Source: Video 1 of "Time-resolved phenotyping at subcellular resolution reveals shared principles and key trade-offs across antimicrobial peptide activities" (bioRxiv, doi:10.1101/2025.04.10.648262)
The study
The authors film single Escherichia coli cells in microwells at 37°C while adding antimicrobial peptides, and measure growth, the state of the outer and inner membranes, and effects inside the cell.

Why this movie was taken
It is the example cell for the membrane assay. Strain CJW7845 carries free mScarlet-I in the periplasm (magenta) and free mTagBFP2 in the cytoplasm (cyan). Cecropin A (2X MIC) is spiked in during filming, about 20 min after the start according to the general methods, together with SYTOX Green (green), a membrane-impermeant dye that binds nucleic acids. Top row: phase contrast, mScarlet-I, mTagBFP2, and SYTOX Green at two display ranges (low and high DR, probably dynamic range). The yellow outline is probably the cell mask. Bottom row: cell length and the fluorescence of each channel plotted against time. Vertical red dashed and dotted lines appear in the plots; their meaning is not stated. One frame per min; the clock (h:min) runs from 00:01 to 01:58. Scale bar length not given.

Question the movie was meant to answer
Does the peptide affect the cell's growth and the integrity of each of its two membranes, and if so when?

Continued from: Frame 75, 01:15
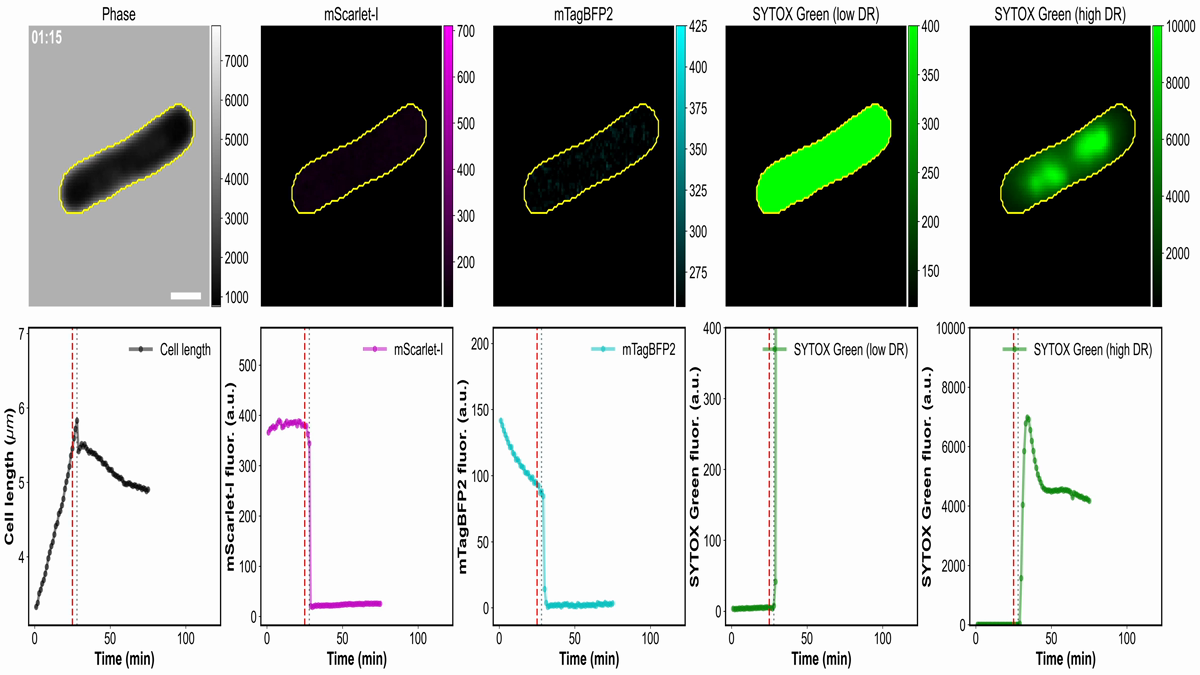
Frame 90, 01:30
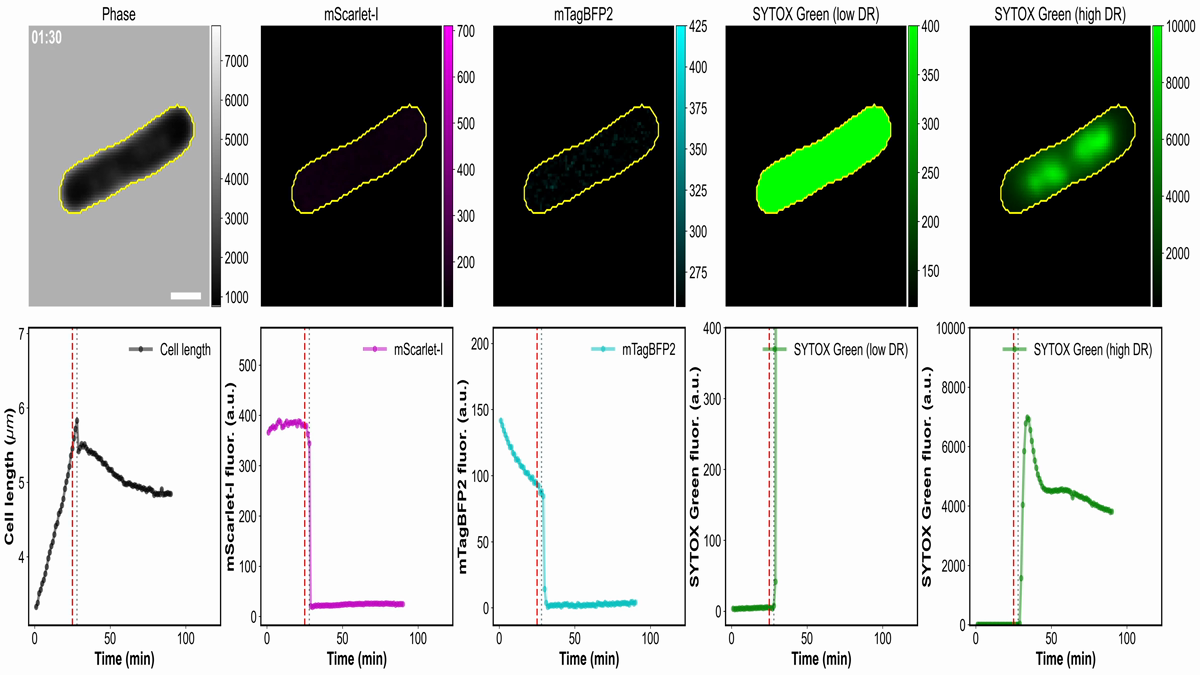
The dead cell has essentially stopped contracting, while its dye-bound nucleic acid signal keeps fading. Length slips from about 4.9 to 4.85 µm and is level from roughly 01:22, apart from single-frame jitter, so the wall has probably reached its relaxed length around the material still trapped inside.

SYTOX Green falls steadily from about 4,200 to 3,800, at nearly the same rate as just before. Because the fall continues after the length levels off, shrinkage is not needed to explain it. The nucleoids themselves dim, by about 10%, so loss of leftover RNA elsewhere in the cell cannot be the whole cause. Bleaching, slow DNA breakdown and escape, or continuing displacement of dye by peptide remain possible. Both nucleoids stay separate and in place, so any DNA loss is gradual and does not disperse them.

The phase-dark interior has become patchier: it pales over the two nucleoids while the poles and midcell stay dark. Protein- and RNA-rich material, such as trapped ribosomes, is therefore probably kept apart from the DNA, as in another cecropin A-treated cell of this study, where ribosomes gathered beside the condensed DNA. A gradual focus change could contribute, but would not by itself be expected to follow the nucleoids. Both fluorescent proteins stay near their floors, with no sign of membrane repair.

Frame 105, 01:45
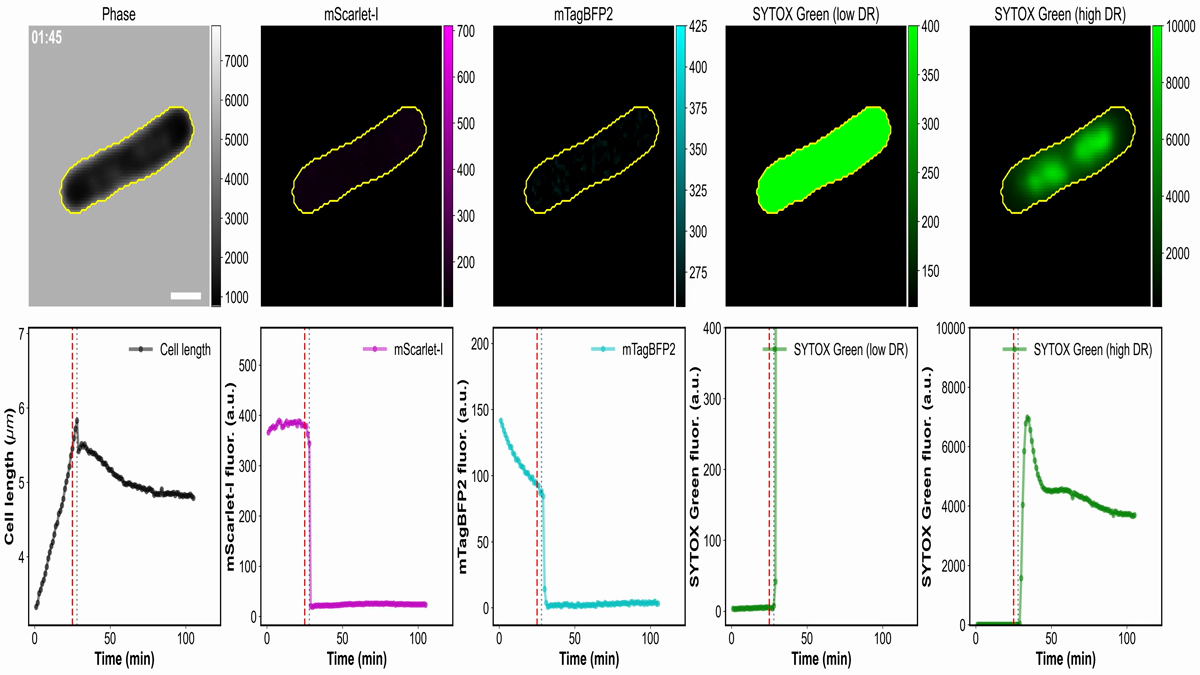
The permeabilised cell is approaching a physical steady state, with no sign of recovery. SYTOX Green falls only from about 3,800 to 3,700, roughly a third of the preceding rate. Bleaching of all bound dye at one constant rate should have slowed only slightly, so it does not readily explain this. The remaining fall is mainly over the nucleoids, by about 5%, while the poles change little, so DNA-bound dye rather than residual RNA is probably what is still being lost. A removable fraction of accessible DNA may be running out, or dye and peptide may be nearing a new binding balance. Bleaching offset by fresh dye remains possible.

Both nucleoids stay separate and in place, so most of the chromosomal DNA is probably still held inside, where its size and entanglement would hinder escape even through open membranes. The cell's length slips from about 4.85 to 4.8 µm, barely beyond the jitter, so the wall shell neither collapses nor regrows. mScarlet-I and mTagBFP2 stay at their floors, giving no evidence that either membrane has resealed and its compartment refilled.

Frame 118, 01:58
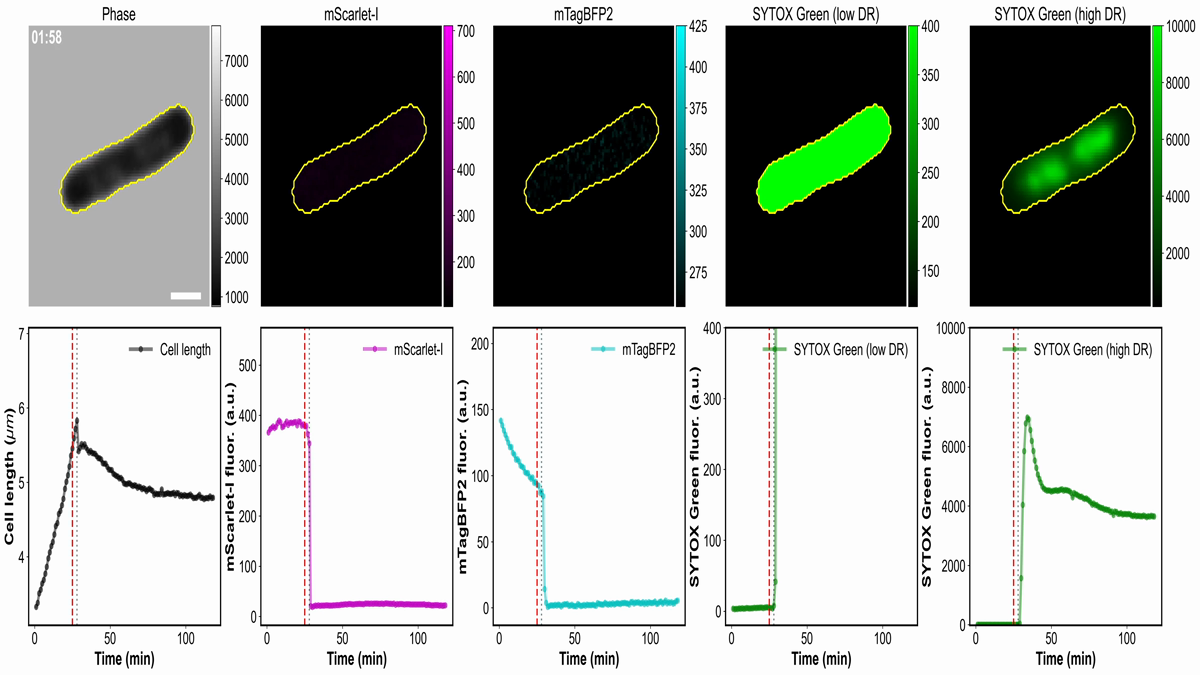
The permeabilised cell has reached a near-steady state and shows no recovery in the 88 min since its inner membrane opened to proteins. SYTOX Green barely changes, from about 3,700 to 3,650, roughly half its peak. That supports the 01:45 view that a removable nucleic acid fraction is running out or dye and peptide are reaching a binding balance; unopposed bleaching should have continued. The two nucleoids remain separate and in place, and length stays near 4.8 µm, so the wall still holds a rod around the trapped chromosomes.

mScarlet-I stays at its floor. mTagBFP2 has crept up only to about 5 since the collapse, with no structured signal in the cell, so background or autofluorescence drift is likelier than new protein.

For this cell, the outer membrane failed and growth stopped within the same minute, about 4 min after the probable addition, and the inner membrane released protein about a minute later. Lasting loss of both barriers makes death very likely, although regrowth was not tested beyond this recording.

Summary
*E. coli* separates its periplasm and cytoplasm with two membranes, while its wall resists turgor. From 00:01 to 00:28 this cell grew without dividing, from about 3.3 to 5.85 µm. It kept mScarlet-I in the periplasm, concentrated at the poles until 00:27, while mTagBFP2 in the cytoplasm declined about as growth dilution predicts. SYTOX Green, added with cecropin A, began to brighten the surroundings at 00:27. At 00:28 mScarlet-I spread from the poles around the cell. By 00:29 the periplasm had lost nearly all of it, the cell had stopped growing and shortened to about 5.4 µm, and a little SYTOX Green had entered. By 00:30 the cytoplasm had lost most mTagBFP2, and SYTOX Green was labelling two nucleoids. Dye signal peaked near 7,000 at 00:34, then fell in two phases to about 3,650 by 01:58. The cell contracted slowly to about 4.8 µm but stayed a rod, its wall probably intact, with its nucleoids in place and no recovery.

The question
Yes: for this cell, growth stopped and both membranes failed. The outer membrane was disturbed by 00:28 and released periplasmic protein by 00:29, the same minute growth stopped. The inner membrane probably began passing SYTOX Green at 00:29 and released cytoplasmic protein by 00:30. The 00:28, 00:29 and 00:30 frames show this sequence, and later frames show that it lasted.

The movie answers clearly what happened and in what order. The timing fits cecropin A as the cause: the dashed line probably marks addition at 25 min, the dye added with the peptide appears at 00:27, and the outer membrane fails about two minutes later. It does not prove it, because the peptide itself is not visible, one cell has no untreated control, and one-minute sampling cannot order growth arrest against outer membrane failure. Another cecropin A-treated cell of the study also shrank abruptly and then lost mTagBFP2 a minute later.

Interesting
1. Periplasmic mScarlet-I left the poles about a minute before escaping. The redistribution is clear; its cause is uncertain. The peptide may loosen the outer membrane before opening it. Cytoplasm re-expanding into the polar space is less likely, since mTagBFP2 did not detectably advance there, and adding solution alone probably does not do it, since another cell kept its caps for about 30 min after its dye arrived. Second-scale imaging with labelled peptide and an inner membrane marker, plus a peptide-free medium addition, could test this.

2. Dye-bound nucleic acid signal fell quickly to 00:48, paused, then declined again from about 01:03. The first fall was strong at the poles and between the nucleoids; the second also dimmed the nucleoids themselves, so loss of RNA alone cannot explain it. Dye displacement by peptide, DNA loss or bleaching could contribute. The two phases are clear, but I have low confidence in any mechanism. Varying light dose, using nuclease-deficient strains, and titrating peptide against dye on purified DNA would help.

3. The cell shortened about 8% within a minute, then about 11% more over the following hour or so. In LL-37-treated *E. coli*, loss of periplasmic protein also usually coincides with shrinkage (PMC5509375). Turgor loss probably explains the first step (moderate confidence); slow draining, compaction of contents or peptide stiffening the wall may explain the second (low confidence). Compare with osmotic shock and detergent permeabilisation, using a labelled wall to check the mask.

